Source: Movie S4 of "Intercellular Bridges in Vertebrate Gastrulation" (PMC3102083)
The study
The authors label the membranes of scattered cells in living zebrafish embryos and image them by confocal microscopy, to study cell shape and the thin membrane links between cells (intercellular bridges) in the epiblast.

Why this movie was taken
It follows one cell equipped with an intercellular bridge during gastrulation. The embryo is otherwise wild type (AB), injected for Tol2-mediated mosaic expression of mDendra2, a photoconvertible protein anchored to the plasma membrane by a Lyn sequence. Red is mDendra2 that was photoconverted with 405 nm light; unconverted (green) protein is not shown, and there is no separate nuclear marker, so unconverted or unlabelled neighbours are not visible. Single panel, 3 frames; the printed clock (h:min:s) runs from 0 to 32 min 55 s. The scale bar, drawn in the first frame, is 25 µm. The embryo's orientation and exact stage are not stated. Other red objects in the field are not identified by the paper.

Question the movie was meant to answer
How do a bridge-bearing cell and its bridge behave over time during gastrulation?

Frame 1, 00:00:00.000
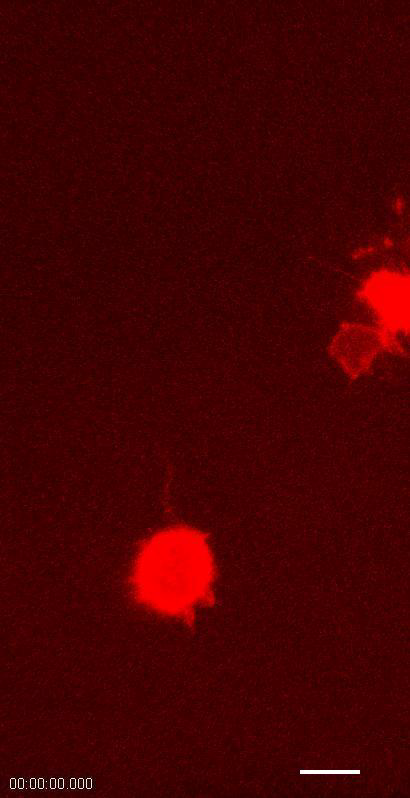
The cell being followed belongs to the epiblast, the layer of a zebrafish gastrula whose cells crawl, exchange neighbours and keep dividing while the embryo spreads over the yolk and lengthens. Its plasma membrane carries photoconverted Lyn-anchored mDendra2, so even a membrane tube too thin to hold much cytoplasm can be traced, while the cells packed around it stay invisible whether they lack the protein or hold it unconverted. Sister cells normally part when the narrow bridge left by the cleavage furrow is cut at abscission; in some tissues that cut is delayed or never made, leaving the cells connected. The movie asks whether such a link persists as its cell moves, changes shape or divides.

At the start the cell is compact and nearly round, roughly 35 µm across, although saturated signal probably inflates that figure. One faint, beaded thread runs some 25 µm from it and fades without reaching a visible partner; this is probably the bridge, but a long filopodium would look similar here. The fading need not mark the thread's end, because converted protein may not yet have spread further along it. On roughly the opposite side, short pointed protrusions show that the surface is still active. The rounding could precede mitosis, but without a nuclear marker one frame cannot establish that. A second bright cell, beside a dimmer angular one, also bears a fine process.

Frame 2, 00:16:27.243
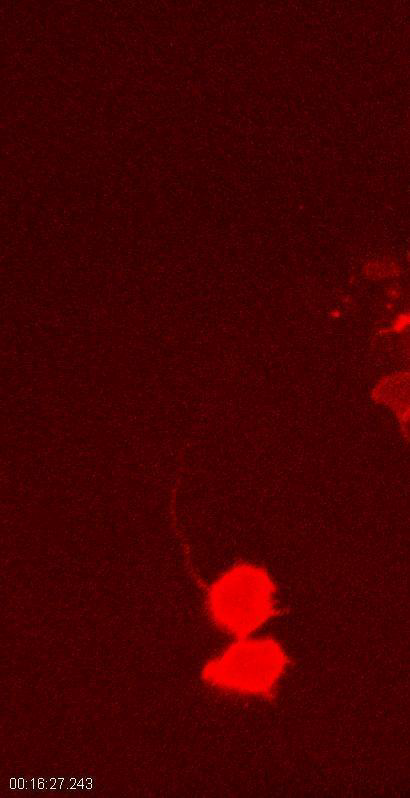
The bridge-bearing cell has divided, and the thread has survived the division: one compact body is now two similarly bright cells joined at a pinched waist. Each daughter is about 27 µm across, roughly what halving the mother's volume predicts, so the earlier rounding was probably mitotic. An actomyosin ring has presumably drawn the furrow nearly closed, leaving the waist as a possible new bridge, although glare could hide a completed cut.

Only the nearer daughter carries the old thread, now traceable for about 65 µm in a gentle curve. Persistence through mitosis favours a bridge over a filopodium, but its far partner remains unseen. The pair has shifted about 40 µm, and other labelled cells have moved too, so tissue movement may have stretched the thread. The gain in visible length is not a clean measure of stretch, though: photoconverted mDendra2 spreading along an already long bridge would also reveal more of it, as the study's own label-spreading movie shows, and so would a change of focus. The farther daughter is already angular and lobed, suggesting that it is resuming protrusive activity, while its sister stays rounder with short spikes.

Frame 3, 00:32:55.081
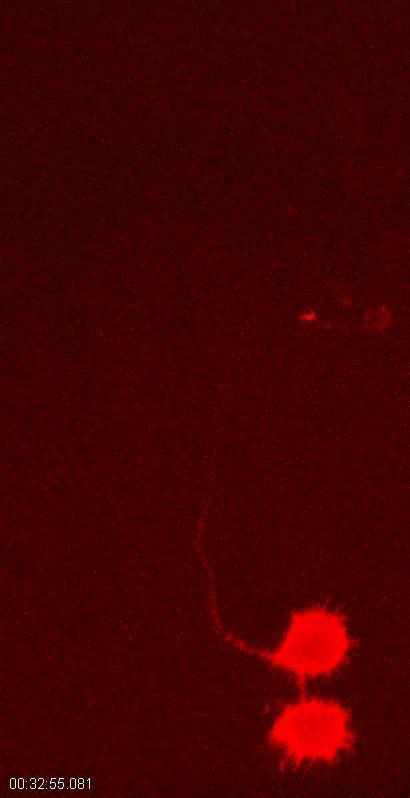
The sister cells have moved apart but are still linked: the pinched waist is now a thin strand roughly 6–9 µm long, and the cell centres have separated by about 8 µm. This supports a new intercellular bridge left by the closed furrow and argues against a completed cut at the last frame. A membrane marker cannot prove that cytoplasm is continuous, however. In the zebrafish gastrula's outer epithelium, wild-type sisters normally stay bridged for about 25–30 min before abscission [PMC8034978]. This link formed somewhere within the past 33 min, so its persistence does not yet show that the cut is delayed.

The nearer daughter still carries the old thread, now traceable for roughly 90 µm, so it appears to hold two bridges, an older inherited one and one from this division. It has shifted about 35 µm while the thread's outer curve moved only about 20 µm, and its surface tapers into the thread's base, suggesting local pulling. Further spread of converted label could account for some of the added visible length, but not for this lag. The bend nearer the cell probably reflects unseen neighbours deflecting the thread.

Both daughters now bristle with fine, filopodia-like spikes. The farther one has lost its broad lobe, so its earlier protrusion was transient.

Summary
Epiblast cells divide while gastrulation movements carry and rearrange them, so a link left by incomplete separation must withstand both mitosis and displacement. At 0 min, the compact, rounded cell carries a faint thread traceable for about 25 µm. By 16 min 27 s it has divided into two cells meeting at a narrow waist, where an actomyosin ring has presumably closed the furrow. Only one daughter keeps the old thread, now visible for about 65 µm.

By 32 min 55 s the sisters have separated slightly but remain joined by a strand roughly 6–9 µm long, probably a new bridge. The old thread is traceable for about 90 µm. Its outer curve has moved about 20 µm while the cell moved about 35 µm, so relative movement has probably stretched or straightened it. The growth in visible length cannot be read as stretch alone, because photoconverted mDendra2 spreading along the bridge, or changing focus, may have revealed more of it. The farther daughter has gained and lost a broad lobe, and both finish covered in fine spikes, so bridges do not prevent active shape change.

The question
The movie answers the question partly. The bridge-bearing cell keeps moving, divides and becomes protrusive, while its bridge persists for at least 33 min and passes to one daughter (first and second frames). The division leaves a second link, clearest in the last frame, so that daughter probably carries two bridges of different ages. Another movie of the study shows a cell holding two such threads for at least 77 min, which makes this reading plausible. The new link is still too young to be called persistent: normal bridges in the gastrula's outer epithelium last about 25–30 min [PMC8034978].

The old bridge's partner is never visible, and could be unlabelled, unconverted or out of view, so its full length and far attachment are unknown. Membrane label cannot show whether cytoplasm is shared, and three frames of one cell reveal neither the bridge's lifetime nor how common this behaviour is. Cutting and reconnection between frames is unlikely but not excluded.

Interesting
First, the old bridge's base and the new link lie roughly 105° apart around the daughter at 16 min, but about 60° apart at 33 min. The cell may have rotated, or tension may have drawn the attachments together. Confidence is low to moderate because this is a projected view; frequent 3D imaging with laser cutting of the old bridge would test for tension.

Second, the old bridge bends sharply near small bright thickenings in the last frame, and single beads were already present along it in both earlier frames. One could be a midbody remnant, but several beads fit travelling or bunched membrane, or adhesions to unseen neighbours, at least as well. Confidence is low; midbody and cadherin markers, with all membranes labelled, could distinguish these.

Third, both sisters are spikier at 33 min than at 16 min, with roughly twice as many spikes. They may be rebuilding contacts after mitosis, or the spikes may be retraction fibres. Spikes also come and go on bridge-bearing cells that do not visibly divide in the study's other movies, so the change may have nothing to do with mitosis. Confidence is high in the change but low in its cause; live actin and cadherin imaging, compared with nondividing neighbours, would help.

